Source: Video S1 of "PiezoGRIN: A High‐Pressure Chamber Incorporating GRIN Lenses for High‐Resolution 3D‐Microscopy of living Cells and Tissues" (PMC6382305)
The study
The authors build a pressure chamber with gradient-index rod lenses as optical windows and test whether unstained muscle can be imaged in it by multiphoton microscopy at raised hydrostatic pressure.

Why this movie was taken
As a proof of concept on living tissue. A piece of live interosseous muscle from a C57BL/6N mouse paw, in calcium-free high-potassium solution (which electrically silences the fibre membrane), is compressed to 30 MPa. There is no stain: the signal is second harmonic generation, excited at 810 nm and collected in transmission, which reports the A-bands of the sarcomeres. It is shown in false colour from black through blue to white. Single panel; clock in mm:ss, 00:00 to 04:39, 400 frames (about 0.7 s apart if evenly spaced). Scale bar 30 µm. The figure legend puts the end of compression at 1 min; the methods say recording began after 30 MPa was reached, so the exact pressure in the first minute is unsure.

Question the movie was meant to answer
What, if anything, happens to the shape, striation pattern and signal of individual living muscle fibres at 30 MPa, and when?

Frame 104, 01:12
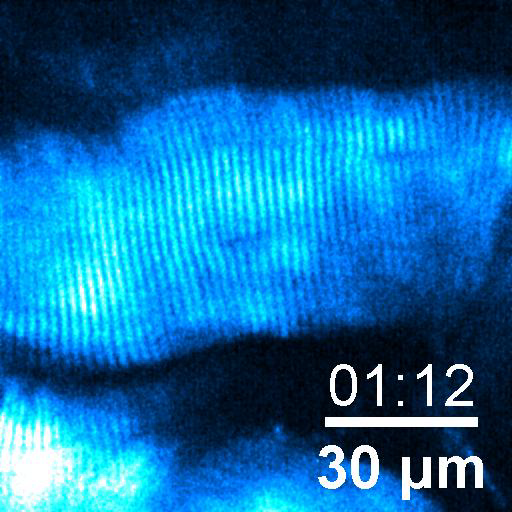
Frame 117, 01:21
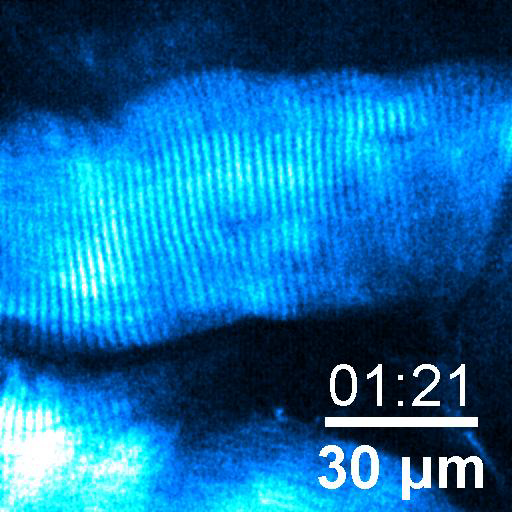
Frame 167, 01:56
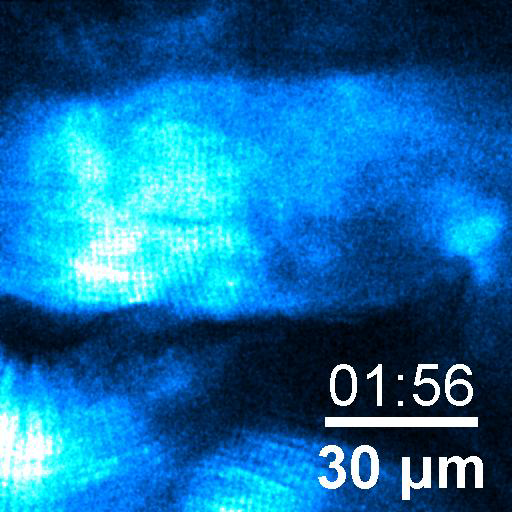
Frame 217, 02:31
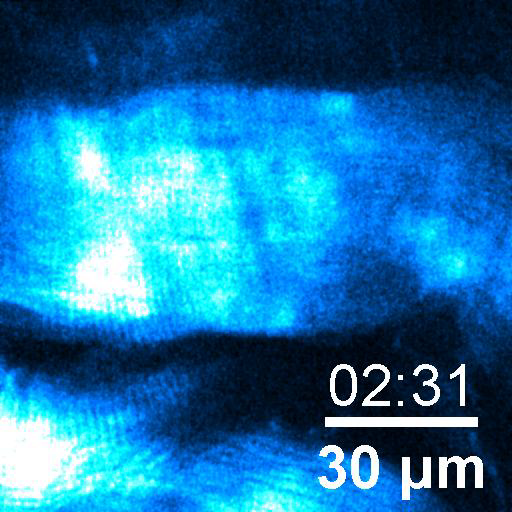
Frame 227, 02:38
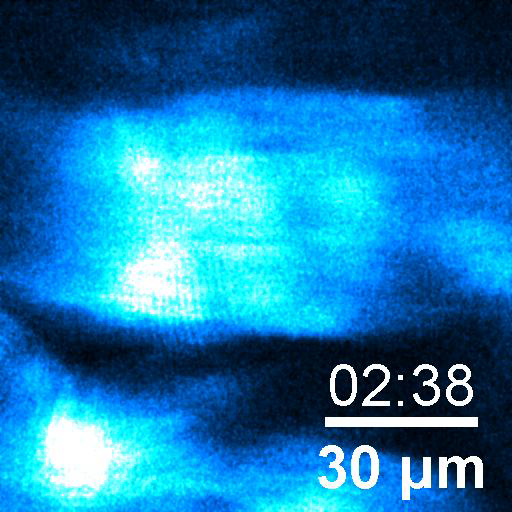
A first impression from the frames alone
Delayed, abrupt contracture of a depolarised fibre without external calcium at 30 MPa. Seen: A-bands are very crisp at about 2 µm at 01:43, gone at 01:51, and back as finer bands of about 1.55-1.6 µm by 01:56-02:01. No relaxation is seen by 04:39. Known: prolonged depolarisation inactivates the voltage sensors, and there is no external calcium, so ordinary excitation-contraction coupling is an unlikely trigger. Inferred: the delay of about 45 s after the stated end of compression, followed by a fast switch, looks like a threshold being crossed, such as store leak outrunning reuptake, ATP loss, or pressure acting on actomyosin. Each small region shortens by about a fifth over several seconds, far slower than unloaded activated mouse muscle. This suggests partial activation or a heavy load.

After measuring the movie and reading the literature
Pressurised muscle fibre abruptly shortens and stays short
One living mouse muscle fibre held at about 30 MPa suddenly shortens by about a fifth, roughly 45 seconds after compression is said to end, and does not relax; the authors already plot and discuss this, though not that the shortened stripes become visible from one end of the view to the other.

What cannot be tested comes first: there is one fully measurable fibre, one movie, no ambient-pressure or low-laser control, no calcium signal and no unaveraged frames. Cause and mechanism are therefore untested here.

In that one fibre the contracture is real and lasting. A-bands lie about 1.85-2.09 µm apart until frame 153 (01:46), cannot be detected in frames 157-159, and return at about 1.5-1.7 µm. Spacing settles at about 0.8 of its start, the right end retracts by about 12 µm, and the short spacing persists to the end, so nothing relaxes by 04:39. No splice or meaningful saturation was found. The period can be followed falling on the left, which makes a change of layer unlikely.

This is the paper's own result. The text gives 2.0 to 1.6 µm; Figure 2F-H shows this fibre and Figure 2J,K plot the step. The authors suggest troponin C deregulation with putative calcium leak and note delayed contractures in neighbours. The first reader's store leak overlaps with that. Heart cells at 20 MPa shorten to a similar length without an acute calcium rise and not under BDM, so direct activation of actomyosin is as reasonable; this is inference. Of two neighbours, one shortened gradually and one was unreadable.

Slow local shortening, read as partial activation or load, is not established. Frames behave like a three-frame running average, and fast motion would erase stripes. But measured central speeds, at most about 0.35 µm/s, are too low for that in simulation, and inversion was inconclusive. The gap remains unexplained.

One detail is absent from the paper. Stripes are lost at 19 of 19 positions within about one frame, but short stripes return in order from left to right at 17 of 19, about 5.2 µm/s, r=0.985; the upper half gives 6.8-7.3 and fails at its lowest threshold. This need not be a front: uniform shortening with averaging also returns stripes left to right. It predicts, however, that the end moves at least 31 px by frame 160, whereas it moved about 2 px. A front fits the end better but predicts a later loss of stripes than seen. Neither model fits everything, so I give the front 0.35.

The finding is real and already reported.

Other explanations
1. Another layer brought into focus. For: 7.4 µm axial resolution; field drift elsewhere in the movie. Against: same outline through the event, local period falls stepwise from 0.95 to 0.85 of start in the left columns, right end retracts. About 0.03.
2. Laser-induced contracture. For: 16 mW scanning, no unscanned or low-laser control. Against: prior pressure reports. About 0.15.
3. Striation-free gap is motion blur from averaging. For: noise correlation; simulated motion at 1 µm/s leaves 4% or less of stripe power. Against: measured speeds of 0.15-0.28 µm/s just before loss and at most about 0.35 µm/s in the centre by blobs, where simulation at 0.3 µm/s leaves about 90% or more; inversion inconclusive; right end almost still in frames 154-160. About 0.4; otherwise loss of register or defocus during uneven shortening.
4. Uniform shortening about a left anchor, with stripes clearing left to right. For: simulated with the same averaging, it also returns stripes left to right (x=200 at 159, x=280 at 163, x=360 at 169-172) and loses them early. Against: it predicts the end has moved 47-63 px by frame 160 with an anchor at x=40 (31 px with anchor at 200), whereas the real end moved about 2 px. About 0.35.
5. Travelling front. For: simulated end positions 464, 449, 434, 420 at frames 164-176 are close to the measured 480, 457, 434, 430; return times also agree. Against: simulated loss is at frames 156-159, later than the observed 154-155; its speed was set from the same data. About 0.4.

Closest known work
PMC6382305 (opened; source, nearest): same fibre, lengths, timing, persistence and an overlapping mechanism. Left as new: only the spatial order of stripe return and the averaging caveat.
PMC9463647 (opened): mouse cardiomyocytes shorten at 10-20 MPa (fixed cells 1.88 to 1.61 µm at 20 MPa), not at 0.1 MPa, blocked by BDM, no acute calcium rise. Differs: heart cells, normal calcium, gradual onset, no front in the passages read.
PMC10003533 (opened, passages): review; resting tension insensitive up to 10 MPa, submaximal contraction potentiated.
PMC9842683 (opened, passages): calcium waves at 117.8 µm/s and contraction bands in permeabilised rat heart; ambient pressure, about 20 times faster.

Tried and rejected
Temporal inversion of an assumed 3-frame average: no clear hidden stripes. Blob tracking for fast central motion: not shown. Slit tracking: unusable. Neighbour period as a repeat: 1 of 2 shortens, but gradually, then ambiguous. First period scripts failed or returned nothing and were rerun. Searches gave no closer open-access skeletal-fibre match.

